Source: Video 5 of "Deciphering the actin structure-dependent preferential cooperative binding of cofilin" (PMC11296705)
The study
The authors use high-speed atomic force microscopy (HS-AFM) and analysis of published structures to examine how the helical twist of actin filaments relates to the binding of cofilin, a protein that binds and severs filaments. Purified proteins are used (rabbit skeletal actin, human cofilin 1); there are no cells.

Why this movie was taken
To follow bare filament stretches on either side of cofilin clusters, together with ordinary filament stretches in the same images. ADP-actin filaments lie gently attached on a lipid membrane (DPPC/DPTAP 90/10) in buffer with 300 nM cofilin, 1 mM ADP, hexokinase and glucose. Nothing is fluorescent: colour shows surface height, brighter being higher. Filaments have periodic height peaks at the crossovers of their two strands; cofilin-covered stretches are identified by greater peak height and altered crossover spacing. The top panel appears to be the height image and the bottom the same field after Laplacian of Gaussian filtering, which sharpens individual actin subunits (panel identity inferred from the methods). Imaging 2 frames per second; printed clock 0.0 to 14.5 s in the frames supplied; scale bars 25 nm.

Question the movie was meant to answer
How do crossover spacing and the distance between neighbouring actin subunits vary over time in bare stretches on each side of a cofilin cluster, compared with ordinary filament?

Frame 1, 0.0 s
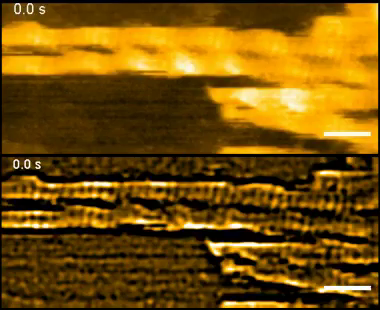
Actin filaments are two-stranded helices of ADP-bound subunits; where the strands cross over, the filament stands tallest, so peak-to-peak distance reads out its twist, normally about 36 nm per half-turn. Cofilin binds between neighbouring subunits along a strand and, as known from other structures, overtwists the helix, shortening the half-turn to about 27 nm, and it binds cooperatively, forming clusters. Hexokinase and glucose deplete residual ATP, keeping the nucleotide ADP. The open question is whether the bare actin beside a cluster also changes its twist or subunit spacing, and whether it does so equally toward the two ends.

At the start, a cluster already sits on one of two side-by-side filaments, the one facing the open membrane: three tall peaks lie roughly 25 nm apart, and lower actin continues on both sides. Its neighbour shows lower, more widely spaced crossovers and serves as the ordinary filament for comparison. The filtered image resolves fine subunit striations along the bare stretches, less regular within the cluster. A third filament ends nearby with two tall, closely spaced peaks, so cofilin probably coats that end too; whether severing made it cannot be told. Filament polarity, and therefore which flank faces the pointed end, is also not evident from this frame.

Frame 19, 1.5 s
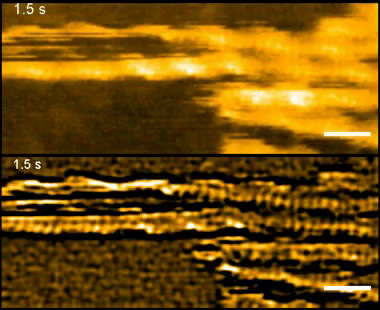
The cofilin cluster holds its size and place over these 1.5 s, and the bare actin on its two sides already differs in twist. The three tall crossovers stay about 24-25 nm apart, no new tall peak joins, and the filament stays continuous, so neither growth nor severing is resolved. At 1.0 s both filaments are whole and can be compared: outward, the crossover next to the cluster lies only about 25 nm away and the next bare half-turn is about 35 nm. On the crowded side the first half-turn beyond the cluster is already about 34 nm, within the neighbouring control filament's 30-35 nm. Overtwist therefore seems to pass out of the cluster on the outward side only, over about one half-turn, though a few unresolved cofilins at that edge could contribute.

Part of the control filament smears into thin streaks at 0.5 s, is whole at 1.0 s and smears again at 1.5 s. This recovery argues against depolymerisation; the filament is probably swinging sideways on its weak attachment faster than the tip scans it. The third filament keeps its two tall peaks, while streaks at its end suggest a loosely held tip.

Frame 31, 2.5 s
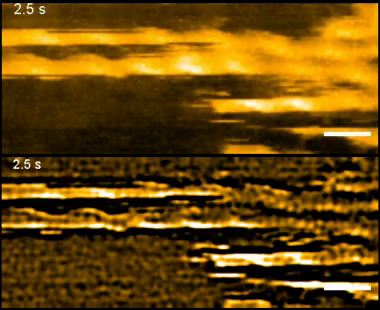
The cofilin cluster persists for another second without resolvable growth or severing, and the bare actin keeps different twist on its two sides. The three tall crossovers stay about 24-25 nm apart. On the flank leading away from the crowded filaments, the first low crossover lies about 26-27 nm from the cluster and the next bare half-turn is about 32 nm. On the crowded flank the first half-turn beyond the cluster is about 36 nm at both 2.0 and 2.5 s, slightly longer than most of the control's half-turns. That fits overtwist reaching into bare actin on one side only, although the short interval spans the cluster boundary, where some cofilin could sit unresolved.

The control filament is continuous again at 2.0 s, though still narrowed, and by 2.5 s it lies closer to the cluster-bearing filament, supporting sideways swinging on a weak attachment.

The third filament keeps its two tall peaks, but between 2.0 and 2.5 s much of the lower actin beside it disappears, leaving streaks and a remnant further in. That actin probably swung away or is moving too fast to image; detachment or fragment loss is possible.

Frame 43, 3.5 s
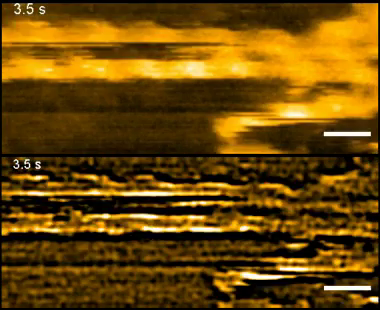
The cofilin cluster remains stable, and its flanks keep their unequal twist. The three tall crossovers stay about 22-26 nm apart and the filament stays unbroken, so neither growth nor severing is resolved. Outward, the boundary half-turn measures about 24-25 nm at 3.0 s and 28 nm at 3.5 s; the next bare half-turn is about 32-33 nm and then 29 nm. The two intervals draw together at 3.5 s, but by only about 3 nm, which is within the uncertainty of locating a crossover from discrete subunits (about 2-3 nm; PMC4337605), so a change of twist is not shown. On the crowded side the first bare half-turn stays near 36 nm in both frames. The control filament, whole at 3.0 s with crossovers about 30-34 nm apart, flattens by 3.5 s as it shifts away from its neighbour.

The third filament's tip swings away from the cluster-bearing filament by 3.0 s and stays bent at 3.5 s, meeting or overlapping actin beside it. A tall crossover remains behind the bend, so this end probably pivots on a loose attachment rather than depolymerising. The lower actin that left its side has not come back.

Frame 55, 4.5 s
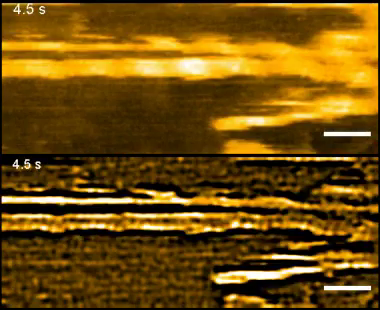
The cofilin cluster neither grows nor severs its filament, and overtwist in the outward bare actin stays confined to the half-turn beside it. That boundary half-turn is about 26-28 nm at 4.0 and 4.5 s, while the next one out is about 32-33 nm in both frames, the same as the control filament's 31-33 nm at 4.0 s. The shorter 29 nm at 3.5 s has therefore not persisted. The low crossover at the boundary stands no higher than ordinary bare crossovers, which argues against much cofilin there, although a few unresolved molecules remain possible. On the crowded side the cluster's last crossover is low and split at 4.0 s and single again at 4.5 s, when the first bare half-turn is nearer 39 nm. Rolling of the filament would lower a crossover in this way when it falls between two subunits (PMC4337605).

The control swings toward its neighbour and narrows by 4.5 s. The third filament's tip straightens by 4.0 s and separates from the actin beside it, supporting a pivot and transient overlap. The inner of its two tall crossovers drops at 4.5 s; rolling or movement during the scan probably explains this, but cofilin loss cannot be excluded.

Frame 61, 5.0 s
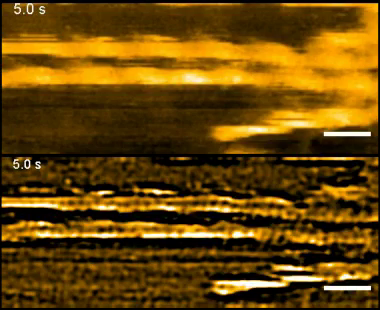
The cofilin cluster stays in place without resolvable growth or severing, and the twist of its flanks is unchanged. Its three tall crossovers are about 22-23 nm apart, with less pronounced heights but the same pattern, so this does not show cofilin loss. Outward, the boundary half-turn is about 28 nm and the next about 32-33 nm, as at 4.0 and 4.5 s. On the crowded side the first half-turn beyond the cluster is about 37 nm, longer than anything on the outward flank. The overtwist is thus still one-sided and short in reach, with no sign here that it advances or retreats.

The control filament is imaged whole again, with subunit striations and crossovers about 30-35 nm apart, matching the second outward half-turn rather than the first.

The third filament again shows two tall crossovers about 23 nm apart near its end. Their return supports movement or rolling at 4.5 s over cofilin loss, though rapid rebinding remains possible.

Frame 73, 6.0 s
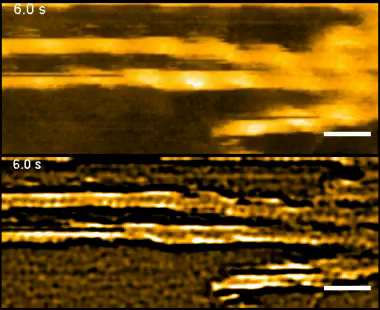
The cofilin cluster holds its overtwisted form while the actin around it keeps moving on its loose attachment. Its three tall crossovers persist at both 5.5 and 6.0 s, about 24-26 nm apart at 6.0 s and prominent again, so the weaker heights at 5.0 s were not lasting cofilin loss. No growth or severing is resolved.

The outward boundary half-turn reads longer here, about 29-30 nm in both frames, close to the 30-31 nm of the next one, while the crowded flank's first half-turn stays at about 34-36 nm. The overtwist beside the cluster may have relaxed briefly. The outward actin appears abruptly cut along its length at 6.0 s, probably because the filament shifted sideways under the tip, so that frame is weaker evidence than 5.5 s; the difference of 2-3 nm is also near the measuring uncertainty. The control filament lies against the cluster-bearing one near the crowded side at 5.5 s, with clear subunit striations, then separates by 6.0 s; its outer crossovers read about 30-35 nm apart, longer than those in the cluster.

The third filament keeps two tall crossovers about 25 nm apart in both frames, further supporting stable cofilin there.

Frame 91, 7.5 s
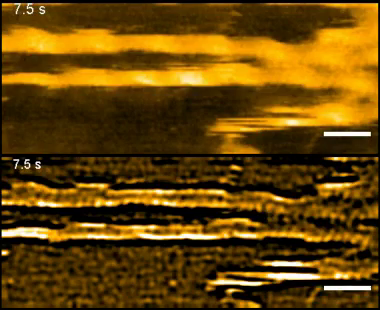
The cofilin cluster comes through another bout of filament movement with its overtwisted pattern intact, and the outward flank again shows tight twist only beside it. At 6.5 s the cluster's stretch thins to a streak, but at 7.0 s three tall crossovers return about 24-26 nm apart. Two remain prominent at 7.5 s, about 24-25 nm apart, while the one toward the crowded side has sunk to the height of bare actin. Recovery within half a second at 7.0 s points to the filament shifting under the tip; whether the crowded-side dip at 7.5 s is rolling or cofilin leaving cannot be told from one frame. No growth or severing is resolved.

Outward, the boundary half-turn is about 24-25 nm at 7.0 and 7.5 s and the next about 32-34 nm, so the longer boundary readings of 5.5 and 6.0 s did not last. The control filament is narrowed along much of its length at 7.0 s, then at 7.5 s shows crossovers about 31-33 nm apart over most of its length.

The third filament's end becomes unsteady: a low projection appears beside the tip at 7.0 s, and by 7.5 s the end breaks into streaks and its outermost tall crossover is unclear. The tip is probably bending or swinging; a separate actin piece touching it is also possible.

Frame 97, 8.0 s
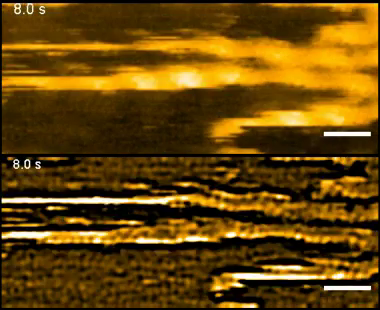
The cofilin cluster again shows all three tall crossovers, about 24 nm apart, so the faint one at 7.5 s had not lost its cofilin for good. The filament stays continuous, with no new tall peak, so neither growth nor severing is resolved.

The outward bare flank keeps its graded twist: a low crossover lies about 24-25 nm from the first tall one, and the next half-turn outward is about 32-33 nm, although the filament is partly blurred there. Toward the crowded side the first bare half-turn is about 36 nm. Overtwist beyond the cluster is still limited to the outward side and to about one half-turn.

The control filament thins to a narrow streak along that outward stretch, with fragments of signal between the two filaments. It is probably swinging during the scan, and offers no usable twist comparison here.

The third filament is whole again, with two tall crossovers about 24 nm apart and its tip bent away from the cluster-bearing filament. This favours a flexing end over actin loss at 7.5 s.

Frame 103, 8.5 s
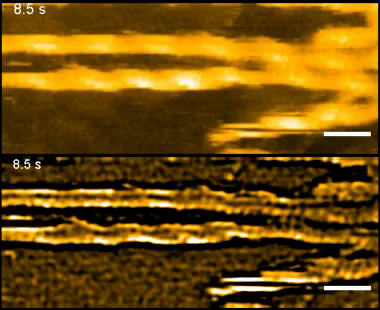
Both filaments are imaged whole at 8.5 s, giving one of the clearest comparisons of the two bare flanks with the control, and it repeats the one-sided pattern seen since 1.0 s. The three tall crossovers sit about 23-25 nm apart. Outward, the low crossover next to the cluster lies about 24-25 nm away, and the next bare half-turn is about 33 nm. On the crowded side, the first half-turn beyond the cluster is already about 36 nm, against 30-33 nm in the control.

Cofilin's twist therefore passes into roughly one half-turn of actin on one side. Earlier AFM work with polarity markers found the short bare half-turn on a cluster's pointed-end side and a slightly long one on the barbed-end side (PMC4337605), so the outward flank probably faces the pointed end; polarity is not marked here. Isolated cofilins did not shorten the half-turn in that work, which makes sparse binding a weaker alternative, though cofilin at the cluster's unresolved edge could still shorten it.

The control filament's full recovery supports swinging at 8.0 s. The cluster neither grows nor severs. The third filament keeps two tall crossovers, about 20-21 nm apart, while its tip streaks again, consistent with a flexing end.

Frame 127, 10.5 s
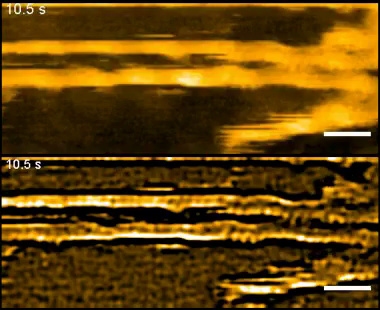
The cofilin cluster survives more filament movement, and its edge on the crowded side now sinks to the height of bare actin. Two tall crossovers stay prominent at 9.0 and 9.5 s, about 24 nm apart, while the crowded-side one splits into two weak peaks no higher than ordinary crossovers. It looks somewhat taller at 10.0 s, when the filament thins to a streak through the cluster, and is low again at 10.5 s. Either part of that edge has lost cofilin, or the filament has rolled so that its crossover falls between subunits. The distance from the central tall crossover to the first bare one beyond hardly changes, about 59-61 nm, so the stretch has not visibly unwound. No severing or outward growth is resolved. The remaining two peaks read about 27 nm apart at 10.5 s, probably motion during the scan.

The outward flank keeps its gradient: about 25-26 nm at the boundary and 32-35 nm beyond at 9.0 and 9.5 s, with weaker crossovers at 10.5 s. The control reads about 30-34 nm at 9.0-10.0 s and is flatter at 10.5 s. Subunit striations are sharp on the crowded flank at 10.5 s.

The third filament's tip is bent from 9.0 to 10.0 s, then streaks again, consistent with a flexing end.

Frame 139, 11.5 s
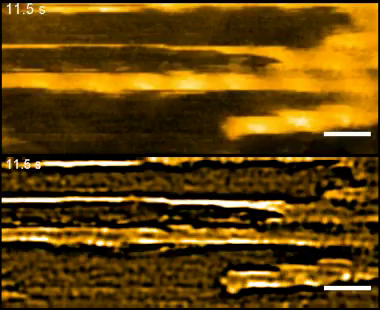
The cofilin cluster keeps its overtwisted form, and its weak crossover on the crowded side partly recovers. At 11.0 s that crossover is a single peak barely above bare-actin height; by 11.5 s it stands out again, though lower than its two neighbours. Full, lasting cofilin loss at that edge is therefore unlikely, while partial occupancy or rolling could explain the change. The three crossovers lie about 22-25 nm apart, which supports motion as the cause of the wide reading at 10.5 s. The filament stays continuous, with no resolvable growth or severing.

The outward bare flank keeps the same gradient: about 26 nm beside the cluster and 31-32 nm in the next half-turn, in both frames. The first bare half-turn on the crowded side is about 36-38 nm. Overtwist still reaches only about one half-turn, and only outward. The control filament is whole at 11.0 s, with crossovers about 30-35 nm apart, then swings and thins to a streak, leaving no comparison at 11.5 s.

The third filament's end steadies, showing two tall crossovers and a lower one further in, about 23-26 nm apart. Its compact tip fits flexing rather than subunit loss.

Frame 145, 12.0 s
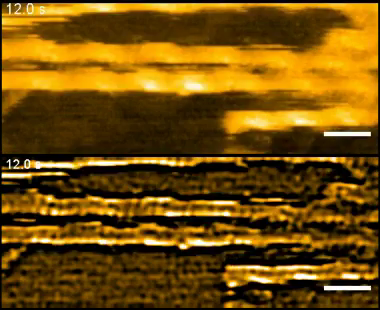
The outward bare actin keeps tight twist beside the cofilin cluster and normal twist further out. The low crossover beside the cluster lies about 25 nm from the first tall one, and the next bare half-turn is about 35 nm. The control filament is whole again, with crossovers about 30-34 nm apart and sharp subunit striations, so the outer half-turn matches ordinary actin in the same frame. The boundary crossover is no taller than its bare neighbours, so extra cofilin there is not evident.

Two cluster crossovers remain tall, about 24 nm apart; the crowded-side one has sunk to bare-actin height again, with a weak split peak. The next bare crossover beyond it has not moved, so this edge has dimmed without visibly unwinding. Neither severing nor growth is resolved.

Another filament now swings into the field on the far side of the control, and its end region approaches the control's outer stretch. The filaments on this weakly binding membrane are evidently mobile enough to meet and part. The third filament keeps its two tall crossovers and a lower inner one, 23-26 nm apart. A low strand, probably another filament or fragment, meets the outer bare flank.

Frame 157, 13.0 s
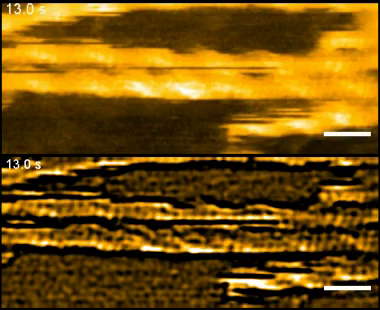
The bare actin beside the cofilin cluster keeps its graded twist, tight at the boundary and normal further out. The boundary half-turn is about 23-24 nm at 12.5 and 13.0 s, and the next is about 33-35 nm. This repeats 12.0 s and matches the control filament's roughly 30-33 nm at 13.0 s. A few unresolved cofilins at the cluster's edge remain possible.

Two tall cluster crossovers stay about 23-25 nm apart. The crowded-side one is at bare-actin height at 12.5 s and slightly raised at 13.0 s, so loss of some cofilin there stays open. The central tall crossover and the first bare one beyond that edge remain about 61 nm apart, however, so no lasting unwinding accompanies the dimming. Subunit striations beyond it are sharp. No severing or growth is resolved.

The control filament narrows along its inner stretch at 12.5 s and recovers by 13.0 s, another probable swing. The filament that came in beside it shows two tall crossovers about 24-25 nm apart at 13.0 s, so it probably carries cofilin too. The third filament's end streaks again, and its innermost crossover now rises to the height of its neighbours; added cofilin or rolling could explain this. The low strand touching the outer flank has largely gone, so that contact was brief.

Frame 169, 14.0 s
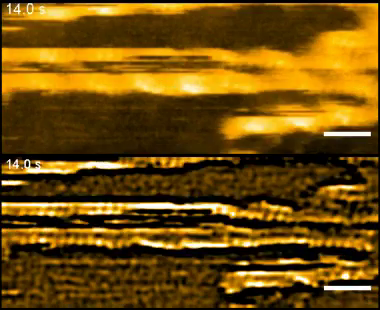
The bare actin outside the cofilin cluster keeps its graded twist, tight at the boundary and normal beyond. The low crossover sits about 26 nm from the first tall one at 13.5 s and 24 nm at 14.0 s, and the next bare half-turn is about 33-34 nm in both frames. This repeats 12.0-13.0 s, so overtwist spanning about one half-turn gains further support. The two tall cluster crossovers stay about 25 nm apart, and neither growth nor severing is resolved. The crowded-side crossover is split into two weak peaks no higher than bare actin, so its own interval cannot be placed exactly; the first bare crossover beyond holds its position, about 61 nm from the central tall one.

The control filament is whole with clear subunit striations at 13.5 s, then narrows by 14.0 s along the stretch beside the cluster, another probable swing, so it gives a weaker twist reference there.

The third filament's end steadies, with two tall crossovers about 25 nm apart. Its innermost crossover is lower again, so its rise at 13.0 s was brief and rolling is likelier than added cofilin. The filament beyond the control stays close by.

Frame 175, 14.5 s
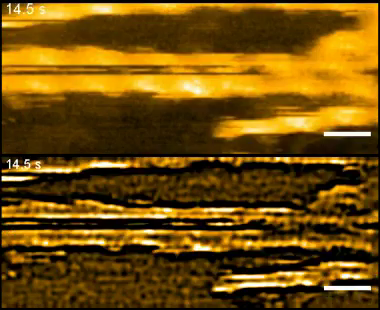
The cofilin cluster ends the movie in place, and the outward bare actin shows its graded twist once more. The boundary half-turn is about 27 nm and the next about 33 nm, close to the control filament's 30-35 nm. Tight twist over about one half-turn, normal beyond, has thus held through most of the movie, with the boundary reading longer only around 5.5-6.0 s. A few unresolved cofilins at the cluster's edge could still shorten that interval.

The central and outward cluster crossovers stay tall, about 25-26 nm apart. The crowded-side one is only just above bare actin, as in most frames since 9.0 s, while it stood clearly taller in most earlier ones. Partial cofilin loss at that edge is possible, but the bare crossover beyond has not shifted, so the helix there has not visibly unwound, and rolling remains an alternative. The contrast between flanks does not depend on that crossover alone, since it was clear in the first seconds when all three were tall. Neither growth nor severing was resolved, and polarity is unmarked. Subunit striations on the bare actin repeat about every 5 nm, as in the control, but are not resolved within the overtwisted boundary half-turn.

The third filament's end streaks again, its outermost crossover blurred, consistent with flexing.

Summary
An actin filament is a two-stranded helix, so its crossover spacing reports twist. Cofilin overtwists the stretch it coats, and this movie asks how far that change passes into bare neighbouring actin.

A cluster of three tall crossovers, about 24-25 nm apart, is present at 0.0 s and stays in place to 14.5 s without resolvable outward growth or severing. Its crowded-side crossover stands tall in most frames to 8.5 s, dipping at 4.0 and 7.5 s, then from 9.0 s is mostly no higher than bare actin, with partial recovery at 11.5 s. The next bare crossover beyond it stays about 60 nm from the central one, so no unwinding follows.

Outward, the half-turn beside the cluster is about 25-26 nm (range 23-30, longest at 5.5-6.0 s) and the next about 32-33 nm (29-35). The first bare half-turn on the crowded side is about 34-36 nm in the first seconds. Control half-turns average about 31-32 nm. The control filament repeatedly thins and recovers (8.0-8.5 s), probably swinging on its weak attachment. Lower actin beside a third filament vanishes by 2.5 s and does not return; whether it left or moved is unknown. The third filament, probably cofilin-coated near its end, keeps flexing, and another filament swings in by 12.0 s.

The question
The movie answers the twist part clearly for one cluster. Bare actin reads as overtwisted for about one half-turn on the outward flank only; that half-turn is shorter than the first bare one on the crowded side throughout, and the second outward half-turn matches the control. Frame-to-frame changes are mostly within the 2-3 nm uncertainty of placing a crossover, so spread further out is not shown. Earlier HS-AFM work found the same order: short on the pointed-end side, normal one half-turn further, slightly long on the barbed-end side (PMC4337605). The outward side is therefore probably the pointed-end side, though polarity is unmarked here. The boundary crossover is no taller than bare actin and isolated cofilin did not change twist in that work, but cofilin at the cluster's unresolved edge could contribute. Averaged over the movie, subunit striations repeat every 5.0-5.3 nm on the crowded flank, the second outward half-turn and the control, so no clear difference appears. They are not resolved in the boundary half-turn, and their variation over time remains unanswered.

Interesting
1. The cluster neither grew outward nor severed in 14.5 s despite free cofilin and an overtwisted neighbour. In earlier work one half-turn of growth took tens of seconds, in 75 nM cofilin or similar (PMC4337605), so the movie may simply be short; balanced exchange at the edge is another possibility. Persistence is clear; the cause is a guess. Longer movies across cofilin concentrations would test it.

2. The crowded-side edge lost height after 8.5 s while the other two crossovers kept theirs. It may lose some cofilin, or the filament may roll so that the crossover falls between subunits, which lowers and shifts a peak (PMC4337605). The drop is well supported; its cause is not. Faster imaging, with washout of free cofilin, could separate the two.

3. The control's half-turn, about 31-32 nm, is below the textbook 36 nm. The striation repeat, about 5.3 nm against an expected 5.5 nm, suggests that scale explains only part of this, so ordinary ADP-actin here may itself be slightly overtwisted, perhaps through a few bound cofilins or the membrane. Confidence is low. Cofilin-free ADP filaments on the same lipid, with a length standard, would test this.

